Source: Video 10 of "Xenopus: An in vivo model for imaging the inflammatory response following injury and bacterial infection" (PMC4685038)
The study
The authors wound the tails and fins of living, anaesthetised Xenopus laevis larvae (stage 46 or older), with or without bacteria, and use transgenic lines with fluorescent myeloid cells to film and track the behaviour of these cells.

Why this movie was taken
It belongs to the cell-tracking analysis of wounded fins, which the paper compares with unwounded, light-stimulated fins. The larva carries lurp1:GFP, which labels most myeloid cells, both granulocytes and macrophages, so the two types are not separated by colour. The GFP signal is shown in white on black, in a single panel. A round excisional wound was made with a 0.3 mm biopsy punch in the middle part of the ventral fin, without added bacteria; the wound is at the bottom of the frame. Each frame is a flattened projection of 5 confocal planes, taken every 2 min for about 9 h, starting 15 min after injury. No clock or scale bar is visible in the frames supplied.

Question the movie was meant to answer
Does a punch wound affect how GFP-labelled myeloid cells move in the fin, and if so, in what direction and how fast?

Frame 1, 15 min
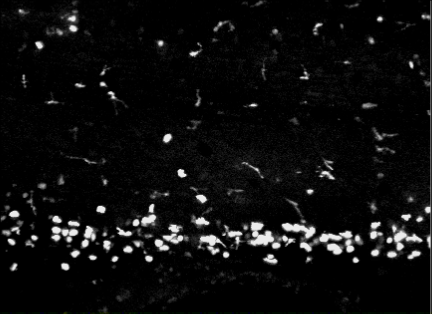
The myeloid cells of the tadpole tail are the innate immune patrol of a thin, transparent tissue: the fin is two epidermal sheets around a loose, matrix-rich core that leukocytes can crawl through. lurp1:GFP marks both granulocytes and macrophages, so shape offers only a hint of identity. Damaged fin cells are known in other systems to release or generate cues such as ATP, hydrogen peroxide and chemokines, which can draw leukocytes in. Tracking here asks whether a sterile punch wound gives these cells a direction and changes their speed.

At 15 min, most labelled cells are still held in a dense band some distance from the wound. Many there are compact and rounded, and the band probably follows the boundary between the tail trunk and the ventral fin, perhaps with its vessels, though no tissue marker confirms this. Further from the wound, sparser cells include thin, branched forms, probably tissue-resident macrophages or other ramified myeloid cells, alongside isolated round ones. Below the band the fin holds few bright cells, and a faint arc probably traces the wound margin. No bright cluster has formed there, so recruitment is not yet evident; this still frame cannot show whether cells have already begun to move.

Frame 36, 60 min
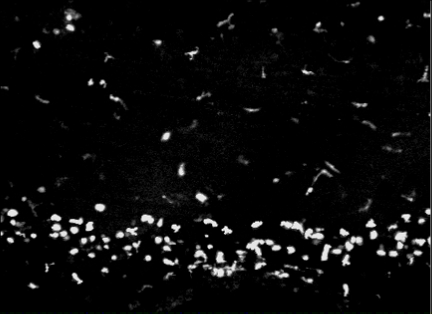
Recruitment has begun, and it is local: myeloid cells on the wound-facing side of the band leave it and crawl into the fin. From about 23 to 31 min, irregular, elongated cells appear between the band and the wound. By 45 min they form a loose row along the probable wound margin, which thickens into a cluster by 60 min as the band opposite it thins. Many band cells to either side stay rounded and nearly in place, although a few scattered cells there also enter the fin.

This graded response suggests a short-range attractant from the damaged edge, to which cells probably respond by polarising their actin and crawling through the matrix. The cue itself is not visible. Cells seem to lose their compact form when they mobilise, so roundness may reflect a resting state more than cell type. Further into the trunk, branched cells reshape their processes and isolated round cells barely move, so the signal has either not reached them or not mobilised them.

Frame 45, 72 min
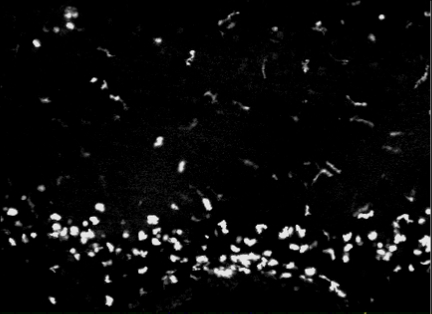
Recruitment is now building a crowd along the wound edge. Myeloid cells keep arriving from the band, and the cluster thickens into a nearly continuous layer that follows the curved margin. The first arrivals stay, so cells are probably being retained as well as attracted.

Cells flanking the wound show that direction matters. Far to one side, two fin cells crawl obliquely toward the wound side, one covering roughly three body lengths in 12 min. On the other side, one cell edges back toward the wound while another travels outward along the margin, until the two nearly meet. Movement along the edge suggests that the cue comes from much of the rim, or that the rim guides contact.

Just on the trunk side of the band, a compact cell elongates by 69 to 72 min, its body shifting woundward and leaving a thin strand behind it, and a slender cell heads the same way. The cue may now reach further, though a neighbouring compact cell barely moves and most branched cells only reshape.

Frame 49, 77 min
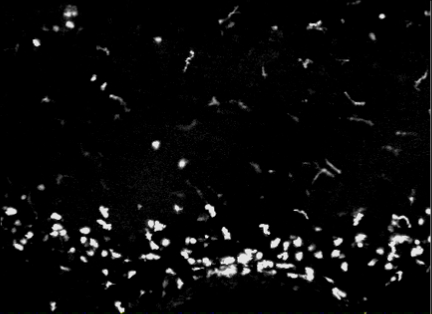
Recruitment continues at a steady pace, with the cells still in the band now feeding the crowd. On the wound-facing side, two neighbouring band cells move toward the fin by up to about a body length, and rounded cells at both ends of the wound-edge layer extend it sideways. Several cells at that edge lie flattened along the curve, probably because they spread on the rim or are squeezed against it.

Direction is strong even far to one side: one fin cell moves along the fin toward the wound, while another shifts only slightly, distally rather than away from it. Cells well beside the punch are therefore probably reading the same cue, which argues against one confined to the stretch facing the band.

On the trunk side, the recently elongated cell advances by less than a body length. The slender cell nearby mostly swings and reshapes, so its earlier heading may have been probing. Deeper compact cells barely move and branched cells remodel in place, so evidence for a wider-reaching cue remains thin.

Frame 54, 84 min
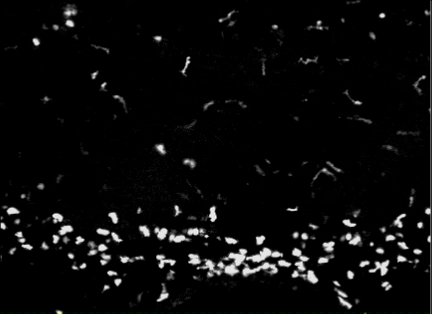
Mobilisation is widening: the flanks and the trunk side of the band now take part more clearly. Beside the wound, several band cells elongate and line up in a row that extends toward the stretch facing the wound. Its larger cells can be followed between frames and are probably crawling, but a few small, evenly spaced spots at its far end stand out only at 84 min, so part of the row may be cells passing in a vessel. On the opposite flank, a dense clump breaks up into separate cells.

Two deeper compact cells that had barely moved also polarise. One extends a process at 80 min and its body follows sideways by about a body length; the other shifts less, obliquely woundward. This strengthens the case for a farther-reaching cue, but branched cells still mostly remodel in place.

The edge crowd remains dense, while cells on both wound flanks move or stretch outward along the probable rim. Far to one side, two fin cells head distally and largely leave the field; one does so close to where the rim itself meets the field edge, so it has probably gone to the wound rather than ignored it.

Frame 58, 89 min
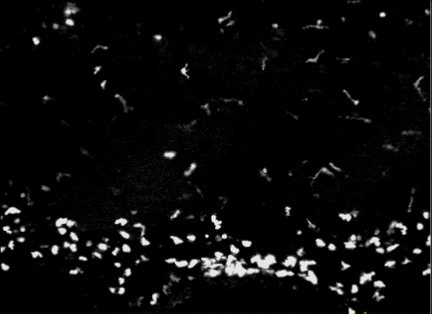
The band beside the wound is now emptying into the fin and toward the wound edge. The row that formed there by 84 min breaks up within minutes: its small, even spots vanish, as passing blood cells would, while several larger cells spread apart individually, as crawling cells would. Crowding makes some identities uncertain. Facing the wound, one cell elongates woundward by 88 min and then nearly reaches the crowd, while its neighbour slides sideways by more than a body length. At one end of the crowd, separate cells close up into a single file, perhaps using the same matrix track.

Both deeper compact cells keep moving woundward, by up to a body length. One first rounds up, then extends toward the wound, a probable repolarisation that further supports a farther-reaching cue. Branched cells reshape but stay in place, so probably respond differently.

On one flank, elongated cells continue distally along the probable rim as another closes obliquely on it. The central crowd persists, consistent with retention.

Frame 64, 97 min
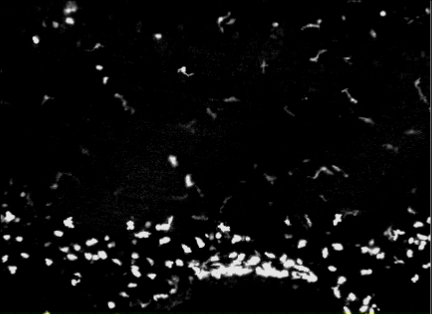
Recruitment is now both feeding and compacting the wound-edge crowd. Between band and wound, three separate myeloid cells move in parallel: two advance obliquely toward the crowd by about a body length, and one further to the side covers nearly two along the band toward the wound-facing stretch. Another joins the crowd by about 95 min, while its neighbour drifts sideways and slightly away. Gaps in the crowd close into a nearly continuous layer, probably because arrivals pack against a rim they cannot cross.

The two deeper compact cells again turn before advancing: both become wedge-shaped by 91 to 93 min, then lengthen toward the wound and shift by up to a body length. Nearby branched cells only reshape.

At 91 min a string of about six evenly spaced spots crosses one flank for a single frame. One cell carried by blood flow would leave about five such spots in a projection of five successive planes, so one or two passing cells would suffice. This supports a vessel along the band, and makes such spots a poor count of cells.

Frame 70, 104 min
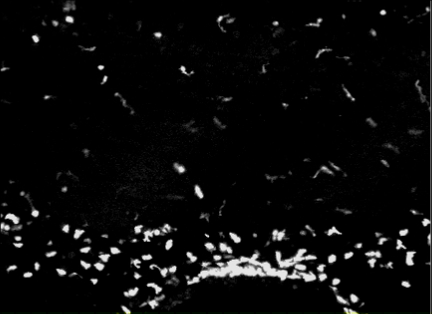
Recruitment is still feeding the wound edge, and the crowd there is getting deeper as well as longer. At one end, rounded myeloid cells lengthen by 104 min and point away from the rim, forming a second layer behind the packed first one, probably because space along the edge is filling. At the other end, cells extend further along the rim.

Supply now comes clearly from the flank: one band cell crawls steadily and obliquely toward the wound, covering about two body lengths. Two cells nearer the crowd advance more slowly, by about one.

The two deeper compact cells again move woundward. The nearer one bends onto a thin strand ahead of it at 99 min, then straightens along its line by 103 to 104 min as its body advances by about a body length. That strand had lain in the same place since about 72 min, behind an earlier woundward cell, and stayed after that cell left. It is therefore probably a matrix track or a slender resident cell, and successive cells seem to share the path. Compact cells furthest into the trunk barely move, so mobilisation still falls off with distance.

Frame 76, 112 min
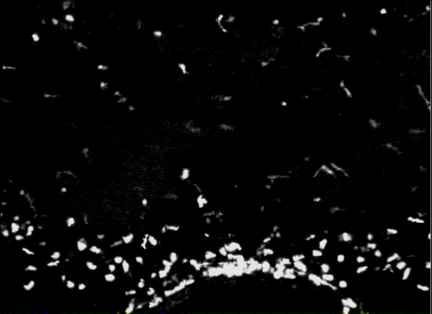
Recruitment from the flank is now a broad, coordinated advance rather than a few leading cells. Beside the wound, several myeloid cells shift together: one runs obliquely woundward by about two body lengths, and others slide along the band toward the stretch facing the wound. A branched cell reshapes there while rounder ones shift around it. On the same side, the rim gains a stretched file of cells leading into the crowd, so cells probably use the edge as a guide.

At the crowd's other end, the outward-pointing cells shorten into compact bodies by 108 min, so that second layer was partly a passing shape change; cells still pile up behind the centre. Behind them, a short row of small, even spots shows at 107 min and is largely gone by 108 min, as flow along the vessel line would leave.

Both deeper compact cells continue woundward by under a body length. The nearer sends out short lobes by 112 min and has passed the thin strand, which now lies between the two cells, in line for the farther one. A compact cell appears abruptly trunkward of the band at 112 min, perhaps delivered by flow or entering the imaged depth.

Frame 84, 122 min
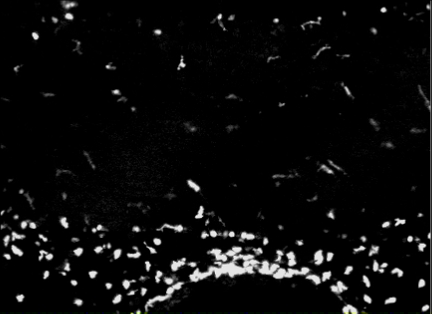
Blood flow is carrying myeloid cells past the wound, alongside the cells that crawl from the band. Behind the crowd, where the band had thinned, two bright spots at 120 min are followed by a row parallel to the fin base at 122 min. Its spots are small and evenly spaced, as one or a few moving cells would leave in successive planes, so the row should not be counted as that many arrivals. None is seen leaving it for the fin. Another compact cell appears suddenly on one flank. The one that appeared at 112 min is gone by 116 min, so it was probably passing through.

The two deeper cells keep crawling woundward by about a body length. The farther one turns from rounded to bilobed, then straightens in line with the thin strand ahead of it. Because that strand was there before either cell reached it, it is probably a shared track or a slender resident cell, now used by a third cell in succession.

At the wound edge, the crowd loosens into several layers as its inner layer stays packed, and cells along one rim join into a nearly continuous file, consistent with edge guidance.

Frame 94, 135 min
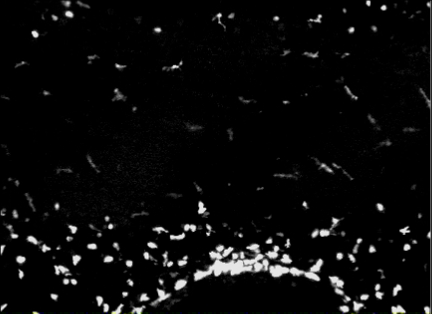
Traffic along the band stays transient: of the 122-min row only a close pair stands out at about 125 min, a few small spots at 126 min, and nothing comparable soon after. A similar row appears briefly on one flank near 129 min. Slow blood flow along the band fits this best, and the study's films of tail vessels show similar trains of rounded labelled cells, but none is seen leaving this row for the fin.

Crawling is the clearer supply. The farther deep cell moves steadily woundward by nearly two body lengths, stretching at 132 min and shortening by 135 min as if pulling in its rear. The thin strand now lies behind it, unmoved after three cells have passed. The nearer cell first turns sideways, then probably resumes toward the wound and reaches the band, where crowding obscures its identity.

At the wound, the central layer persists while cells behind it rearrange and pack again. The file along one rim breaks into separate cells, so edge attachment is probably looser there. Deeper branched cells mainly reshape.

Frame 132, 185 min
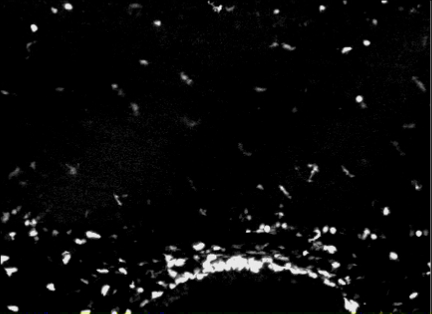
Recruitment is shifting from supply to consolidation. Over these 50 min, bright myeloid cells become sparser in the band and flanking fin, while the wound-edge layer becomes smoother and more continuous around the rim. Those that still move on the flanks mostly head woundward, though crowding prevents a count of arrivals. Behind the packed layer, dimmer cells appear as thin shapes parallel to the edge and, unlike the bright cells, hold their places from frame to frame. They may be leukocytes spread in the matrix, or resident fin cells that have begun to make GFP.

Mobilisation now includes slender trunk cells. Nearest the wound, one long cell bends by 152 min, shortens, then moves woundward from about 168 min; deeper ones shift obliquely the same way. This fits a slower response or a later-arriving cue. A neighbour only becomes more branched, and one farther cell crawls steadily away from the wound. Another slender cell creeps along the line of the vessel traffic, parallel to the fin base, over several body lengths, so tissue structure as well as the cue guides movement.

The remaining deep compact cell nears the band by 143 min, then is lost among others. Brief rows there again suggest flow.

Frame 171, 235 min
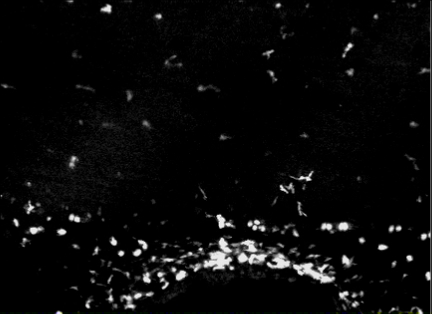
The wound-edge infiltrate is loosening into a broader, more mixed population. Gaps open in the smooth inner layer from about 209 min; by 235 min myeloid cells form separate clumps with more cells behind them, and the cluster at one end of the rim splits up.

A second population is now visible near the wound. In the fin beside the rim, thin, star-shaped cells brighten from almost nothing in fixed places, with no cell seen crawling in. Resident cells switching on the reporter fit this better than arrivals. The same promoter is reported to turn on in non-myeloid cells, including mesenchyme, after tadpole tail amputation (PMC7033733), so these may be fin mesenchyme; resident macrophages making more GFP are the alternative.

Recruitment has not stopped. One band-side cell stretches toward the rim by 201 min and probably joins the crowd by 209 min. On the trunk side, a dim slender cell crawls obliquely woundward over several body lengths, then branches beside a ramified cell that stays put while reshaping. A third advances by a body length or two. Slender and branched forms can thus be states of one motile cell. Rows of rounded cells still come and go along the band, consistent with intermittent flow.

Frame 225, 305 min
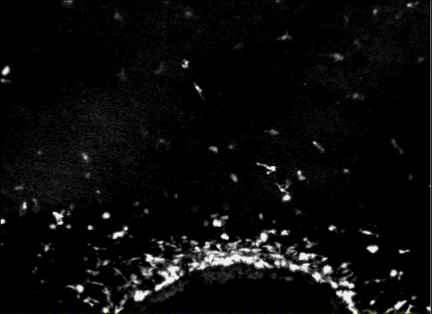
The wound-edge infiltrate reorganises again: myeloid cells close the gaps seen at 235 min and by 270 min form a nearly continuous inner layer, which breaks into clumps near 290 min and re-forms by about 300 to 305 min. They also extend further down both sides of the rim. The loosening at 235 min therefore looks more like repacking than dispersal. The packed cells mostly stop at a faint, grainy strip along the wound side, probably rim epidermis acting as a barrier.

Behind this layer the dim, thin cells form a broader zone. Star-shaped ones beside the rim keep brightening where they stand, and the strip itself brightens too, so part of the widening signal is probably non-myeloid tissue turning on the reporter rather than more leukocytes.

Exchange with the crowd is visible at its outer border: one bright cell reaches it by 293 min and is lost among others there; from about 302 min a bright cell, perhaps the same one, protrudes from it.

The trunk still shows some woundward movement. One slender cell moves obliquely toward the wound from about 270 min, then slows after 293 min. A ramified cell mostly reshapes and drifts sideways. Rounded cells cluster behind the crowd at 282 min but are largely gone by 305 min, again suggesting transient vessel traffic.

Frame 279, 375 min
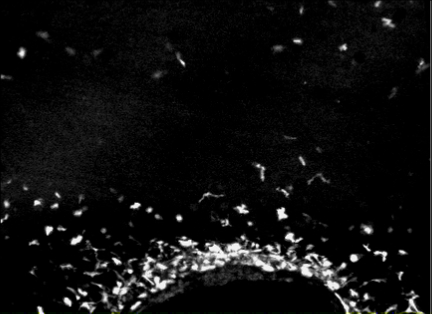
The wound-edge signal is deepening, but much of the added depth is not new arrivals. The bright inner layer of 305 min loses its sharp outline as cells of several irregular layers lie behind it, and on one flank the file along the rim gives way to scattered cells. Many of the thin, branched cells in these layers and in the neighbouring fin stay in fixed places and grow steadily brighter, as resident cells turning on the reporter would. Brighter, mobile leukocytes shift among them.

Slow recruitment from the trunk continues more than five hours after injury. One dim slender cell crawls steadily and obliquely toward the wound from about 317 min, covering roughly three body lengths before spreading sideways near the band. Another moves woundward after 340 min, while the slender and ramified cells between them reshape almost in place. Far deeper, two cells meet around 340 min without net woundward progress, so direction remains uneven.

Rounded cells still change places along the band. One bright cell that sat at the crowd's outer border from about 305 min lets go after roughly 357 min, becomes lobed and crawls trunkward to the band side by 375 min. Others nearby are lobed too, but their headings are not yet clear.

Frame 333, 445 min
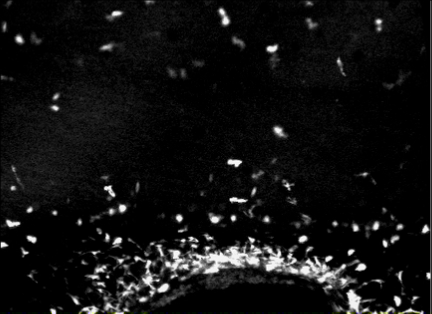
Traffic near the band has turned: some myeloid cells still appear to feed the crowd, but those that move between band and lower trunk now mostly head away from the wound. The bright, lobed cell that left the crowd's outer border can probably be followed trunkward from 375 to 445 min. It covers about seven body lengths, branching and stretching as it goes, which fits active crawling better than flow. Other bright cells follow similar, less certain paths.

This cell is a candidate for reverse migration, since it had touched the crowd, though whether it ever reached the wound rim cannot be seen. In zebrafish, neutrophils leaving a wound were better described as wandering at random than as driven away (PMC3413999), and a weakened cue would do the same here.

Rounded cells gather behind the crowd between about 387 and 422 min, then that gap clears, probably as some join. The crowd stays dense, and its outer border becomes ragged with thin processes pointing away from the rim. Most of these keep their places and brighten, so they may belong to resident fin cells rather than to departing leukocytes. A clump persists at one end.

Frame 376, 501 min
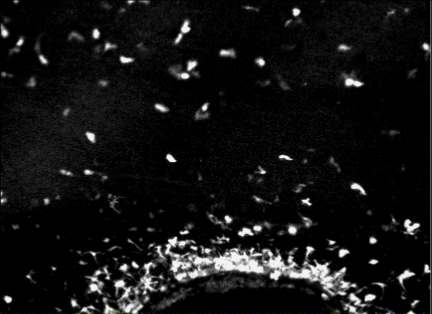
The trunk is now filling with bright, fast myeloid cells from two sides. From the band, two cells can probably be followed as they bend, lobe and stretch, each covering roughly six body lengths away from the wound; in the lower trunk only about a quarter of moving cells head woundward. From the far side, bright cells enter the field and crawl toward the wound, and in the upper trunk about two thirds of moving cells do so. The second band cell seems to travel behind or beside another for part of the way, perhaps on a shared matrix track. A rounded band cell elongates by 454 min and follows trunkward, then is lost. The band on one flank has nearly emptied.

Two opposed streams that meet are hard to explain by repulsion from the wound alone. A weakened wound cue plus a general rise in motility fits better, and hours of imaging light could contribute.

A dim, branched cell at the band also stays put, but it brightened there from nothing after about 290 min, so it may be a resident cell turning on the reporter. The clump at one end of the rim loosens into separate cells, while the central layers remain packed, consistent with retention more than eight hours after injury.

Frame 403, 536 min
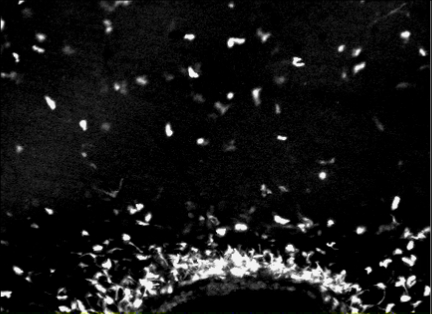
The myeloid cells remain in a two-way state: a retained wound-edge crowd, with traffic beyond it running both ways. Near the band, one bright cell can probably be followed from 524 min as it moves about five body lengths trunkward in 12 min, and another moves more slowly the same way. Deeper in the trunk on one flank, a bright cell travels obliquely woundward over about four body lengths between 527 and 536 min, so fast movement is no longer tied to one direction. A flank cell also slides sideways and slightly woundward until about 512 min, pauses, then turns trunkward beside a dim slender cell. The branched cell at the band holds its place.

Separate, mostly compact cells multiply in the fin on that flank, possibly shed from the rim, spilled from the band or come from outside the field; crowding hides their origin. Rows of spots come and go along the band, again fitting vessel traffic.

The central crowd becomes fuller rather than patchier, partly because fixed, branched cells within and around it keep brightening. Its wound-side border has also advanced into the wound since about 445 min, by roughly a body length more than nearby fixed cells, so the margin may be slowly closing. The wound's early directional hold on cells beyond the crowd has weakened; linking that bias to injury needs the unwounded, illuminated control.

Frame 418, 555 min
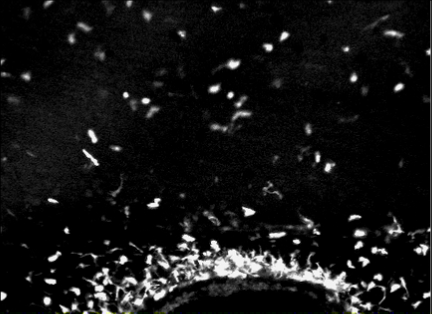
Traffic beyond the crowd runs in both directions, with no trunkward stream dominating. On the trunk side, one bright myeloid cell stretches into a thin rod and crawls obliquely woundward by about six body lengths in 19 min, passing a neighbour that shifts back and forth with little net progress. Another cell moves trunkward by two to three body lengths until 542 min, then almost stops.

Reversals are common. A rounded cell near the band drifts trunkward until about 549 min; by 551 min it probably overlaps another, and the brighter of the two then lies back toward the wound. The flank cell heads slowly trunkward until about 543 min, then is lost; a bright cell beside the branched one at 546 min could be it reversing, or another. This looks more like persistent random crawling with a weak cue than organised departure.

The wound-edge crowd persists, so retention or replacement still holds, and the fixed, branched cells around it stay bright and in place.

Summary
Myeloid cells in this fin form a nearby reserve that a wound can mobilise. At 15 min most are compact cells in a band along the probable fin base, with thin, branched cells scattered in the trunk. From about 23–31 min, band cells facing the wound change shape and crawl into the fin. They line the margin by 45 min and form a dense crowd by 60–89 min. Flank cells then join, and three deeper compact cells crawl woundward from about 69–84 min, along a shared path. Slender trunk cells follow from about 168 min. The cue is unseen, but probably comes from the damaged edge and weakens with distance. Brief rows of even spots along the band, as at 122 min, probably show vessel traffic, not arrivals. From about 200 min, star-shaped cells around the rim brighten in fixed places, so later growth of the signal is partly cells turning on GFP. From about 375 min bright cells fill the trunk from both the band and the far side. By 555 min traffic beyond the crowd is mixed, while the crowd persists, consistent with retention or replacement.

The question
The movie answers it well for direction early on. In the first 45 min few cells outside the wound-facing stretch move. At 60–90 min about four in five moving band cells head woundward, at 90–135 min about nine in ten on the flanks, and nearly all in the flanking fin. The bias fades by 305–375 min and is absent or slightly reversed near the band after 375 min, although trunk cells then crawl about ten times faster than in the first hour. Direction and speed are thus separable: the wound first gives both, and later movement is fast but poorly aimed. Speed is approximate, with no scale bar. If the rim's curve still matches the 0.3 mm punch, net woundward drift at 60–90 min is about 0.5–0.7 µm/min, within the 0.11–0.95 µm/min reported for zebrafish neutrophils (PMC3413999); the fastest tenth of band cells reach about 2 µm/min, and late trunk cells up to 2.5. Attributing this to the wound needs the unwounded, illuminated control.

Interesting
First, mobilisation is delayed with distance: band cells move by 31 min, deeper compact cells by 69–84 min, slender ones from 168 min. A spreading cue, relay between leukocytes or different cell types could explain this. I am moderately sure of the sequence, though few deep cells were followed. Test: map onset against distance with separate granulocyte and macrophage reporters, with and without leukotriene B4 blockade.

Second, the ragged late crowd may not be all myeloid. Branched cells around it go from dark to bright without moving, first near the rim and later further out, and a strip at the rim brightens too. The same promoter is reported to switch on in non-myeloid cells, including mesenchyme, after tail amputation (PMC7033733); resident macrophages are the alternative. I am sure of the in-place brightening, less of the cell type. Test: a second myeloid marker with a mesenchymal one; until then, late GFP area should not be read as leukocyte number.

Third, bright trunk cells (compare 375 and 555 min) come from two sides. One can be traced from the crowd's outer border, where it sat at 305–357 min, a candidate for reverse migration; others enter from the far side. Whether the rise in motility reflects injury or imaging light is open. Test: photoconvert crowd and band cells separately, with a vessel marker and an unwounded, equally illuminated fin.

